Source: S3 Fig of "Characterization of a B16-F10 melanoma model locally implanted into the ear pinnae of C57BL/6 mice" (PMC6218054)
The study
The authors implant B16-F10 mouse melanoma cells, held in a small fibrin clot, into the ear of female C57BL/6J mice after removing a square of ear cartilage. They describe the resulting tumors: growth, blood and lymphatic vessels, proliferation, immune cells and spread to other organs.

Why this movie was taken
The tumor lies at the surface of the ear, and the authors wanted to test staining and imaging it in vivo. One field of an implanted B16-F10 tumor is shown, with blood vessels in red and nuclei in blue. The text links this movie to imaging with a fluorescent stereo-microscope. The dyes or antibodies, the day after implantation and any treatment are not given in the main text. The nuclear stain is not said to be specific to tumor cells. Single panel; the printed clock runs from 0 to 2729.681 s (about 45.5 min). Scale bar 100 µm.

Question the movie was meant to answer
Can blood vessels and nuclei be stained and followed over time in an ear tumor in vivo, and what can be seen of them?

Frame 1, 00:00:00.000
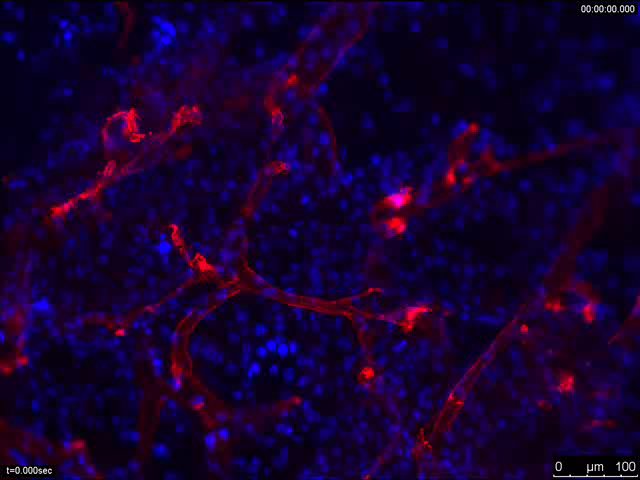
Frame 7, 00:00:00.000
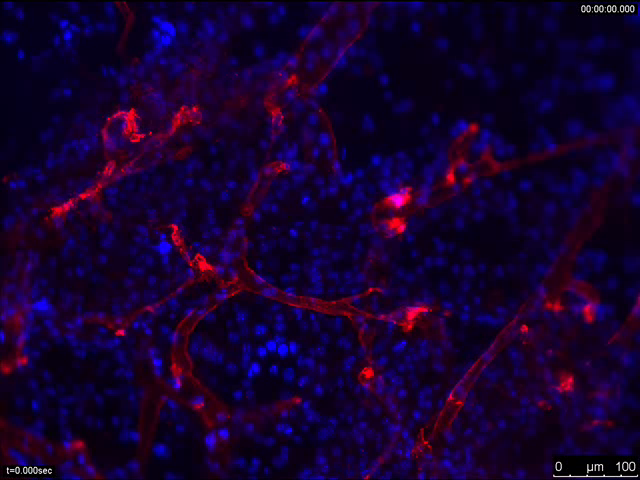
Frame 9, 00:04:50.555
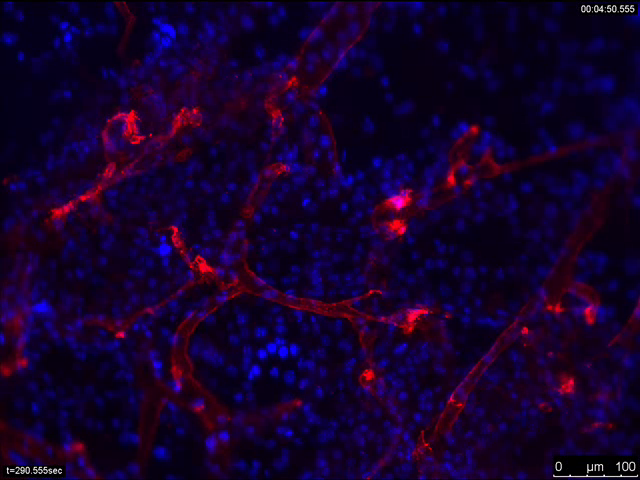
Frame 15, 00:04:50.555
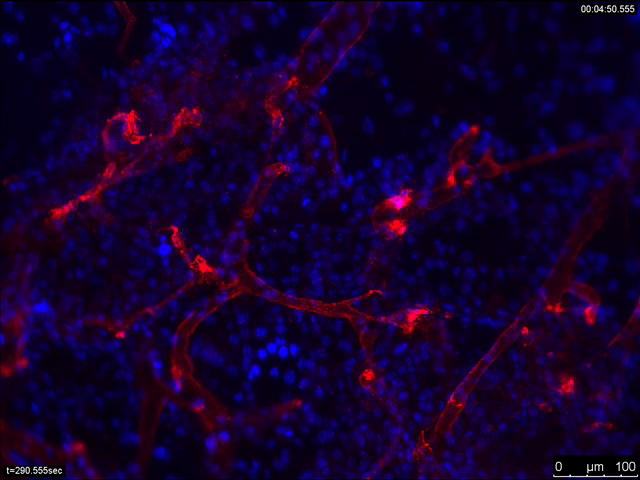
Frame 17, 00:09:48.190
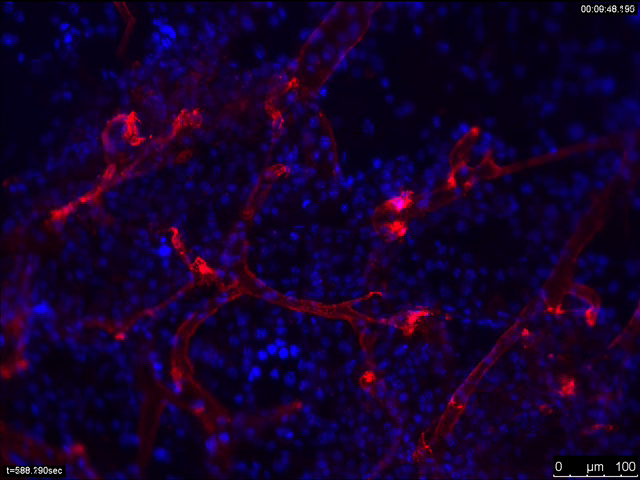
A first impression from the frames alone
Nuclear stain slowly redistributes: an overlap patch fades while neighbouring nuclei that stay in place brighten. Seen: the patch where nuclear and vessel stain overlap loses much of its nuclear signal across the three runs (about 40% relative to other nuclei in the notes). The adjacent nucleus gains about a third and a faint isolated nucleus about three quarters, with positions kept. Known: uniform bleaching cannot brighten neighbours, and DNA dyes can leave or be released from cells with compromised membranes. Inference: a dying cell or one that has taken up label may be releasing dye that nearby cells capture, or late-loading cells may still be taking up free dye. Saturation and small depth changes could contribute. If real, this would report membrane integrity and local dye transport in the tumor, and would make stain intensity an unreliable marker of cell identity.

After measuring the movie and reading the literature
Nuclear dye evens out between tumor cells
In one ear melanoma stained in a living mouse, many bright nuclei dim while 110 of 886 nuclear spots, mostly faint ones, brighten in place before the change stalls, probably because the DNA stain was still spreading through the tissue, though slow focus drift contributes and cannot be fully excluded.

Two limits first. No depth stack, death marker or second movie exists, so cause is inferred from one field. And the effect is absent from the last run: 0 of 886 nuclear spots brighten by 15% there.

The first reader's pixels hold up. The overlap patch falls to 0.55 of its raw brightness, the nucleus beyond rises to 1.23 and the likeliest faint nucleus to 1.40; relative to the median nucleus these are 0.63, 1.39 and 1.58. Which faint nucleus was meant is uncertain.

These spots belong to a field-wide evening-out. Of 886 spots, 110 gain more than 15% raw, 108 of these also against local background, and 49 without any change of width; 409 lose. Faint spots tend to gain and bright ones to lose. One steadily falling component carries 76% of the variance.

Bleaching cannot brighten nuclei. Drift in depth is the serious rival. For dye: time explains 75% of variance and focus 22%; blurring an image brightens no spot by 15%; vessel antibody, which should not exchange, gains in 0 of 292 points, or 2 of 328 with the nuclear detector. For drift: vessels carry a weaker component with the same time course, gainers narrow slightly, and only 13 of 886 spots gain within run 2 once its blurred start is skipped. I put redistribution at about 62% and drift as main cause at 27%.

The supplement suggests how. The opened tumor was bathed in DAPI at 1 ug/ml, washed and imaged under ascorbate buffer. DAPI enters intact cells slowly and damaged ones readily (established; used as an exclusion dye). Early-loaded nuclei losing dye while deeper or tighter cells still load would level brightness and then stall. That is inference.

The more striking idea, one dying cell feeding its neighbours, is not supported. Neighbours of fading nuclei gain no more than those of other bright nuclei, close fader/gainer pairs are as common as chance predicts (14 against 16 +/- 4), and the patch's neighbours are unremarkable. Adding artificial transfer shows the test detects roughly 30-50% of the lost light reaching neighbours, not 5-10%, so weak transfer remains possible.

The paper uses the movie only to show feasibility and nowhere reports intensity change in the text, supplement or figures read. Olive and colleagues described the same levelling for Hoechst 33342 in spheroids in 1985. What remains new is DAPI, in a living tumor, nucleus by nucleus, in one field. Practically, stain brightness here should not be used to identify cell types without a depth control.

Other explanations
1. Slow depth, tissue or illumination drift as the main cause: about 27%, and a minor contributor otherwise. For: the red time component, narrowing of gainers, near-time focus-mismatched pairs resembling the trend (r up to 0.56), few in-focus gains within run 2. Against: 49 strict gainers keep their width; synthetic blur gives 0 raw gains over 15%; the patch's loss does not depend on aperture; red gains 0 of 292 or 2 of 328.
2. A dying or labelled cell releasing dye to its neighbours, as the main cause: about 4%. Neighbours of strong faders gain less than those of other bright nuclei (difference -0.057, null SD 0.049); close fader/gainer pairs 14 against 16 +/- 4 by chance; the patch's 10 neighbours gain +0.19, only the 75th percentile among bright spots. Positive control: the test would show transfer of about 30-50% of the lost light (difference 0.044-0.101) but not 5-10%, so weak local transfer is not excluded.
3. Bleaching, saturation, compression or display scaling alone: about 5%; cannot give selective raw gains.
4. Vessel clearance: about 2%; distance correlates 0.09, not significant after brightness is allowed for.

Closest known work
Nearest: PMC1977212 (Olive, Chaplin and Durand 1985; opened). After Hoechst 33342 staining of V79 spheroids, bright outer cells lose dye and inner cells brighten while the mean falls; at 1 uM, 70% of cells gain over 3 h although the mean drops 50%. Same: bright lose, dim gain, mean falls. Differs: Hoechst 33342 not DAPI, spheroids measured by flow cytometry over hours, and it calls redistribution minimal over 30-60 min. It cites tumor redistribution earlier still (Reinhold and Visser 1983, not opened). Left as new: DAPI, living opened tumor, single nuclei followed in place, one movie.
PMC4496231 (opened): DAPI as an exclusion dye; no tissue kinetics.
PMC3581585 (opened by keyword): intravital ear immunofluorescence; no DAPI or nuclei matches.
PMC3599614 (opened by keyword): Hoechst time-lapse in neurons; no redistribution in the passages read.
PMC2246513 (abstract only): Hoechst 33342 stably bound at least 2 h, which speaks against fast exchange for that dye.

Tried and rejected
Local dye transfer: a brightness-adjusted distance trend (rho -0.19) vanished against bright non-faders and in the pair shuffle. Short-range autocorrelation not used: close spots share light. Vessel clearance: no effect beyond brightness. Sharpness-intensity correlation (rho 0.62) not read as drift, because a brightening nucleus on fixed haze sharpens by itself; the width test replaced it, and it still shows slight narrowing. Regression to the mean is not the sole cause (split exposures). Withdrawn: that red shows no time trend (a check found a weaker one), that no red spot ever brightens (2 of 328 do), and that all six matched-focus pairs are independent evidence (only 6 and 25 avoids the defining exposures).

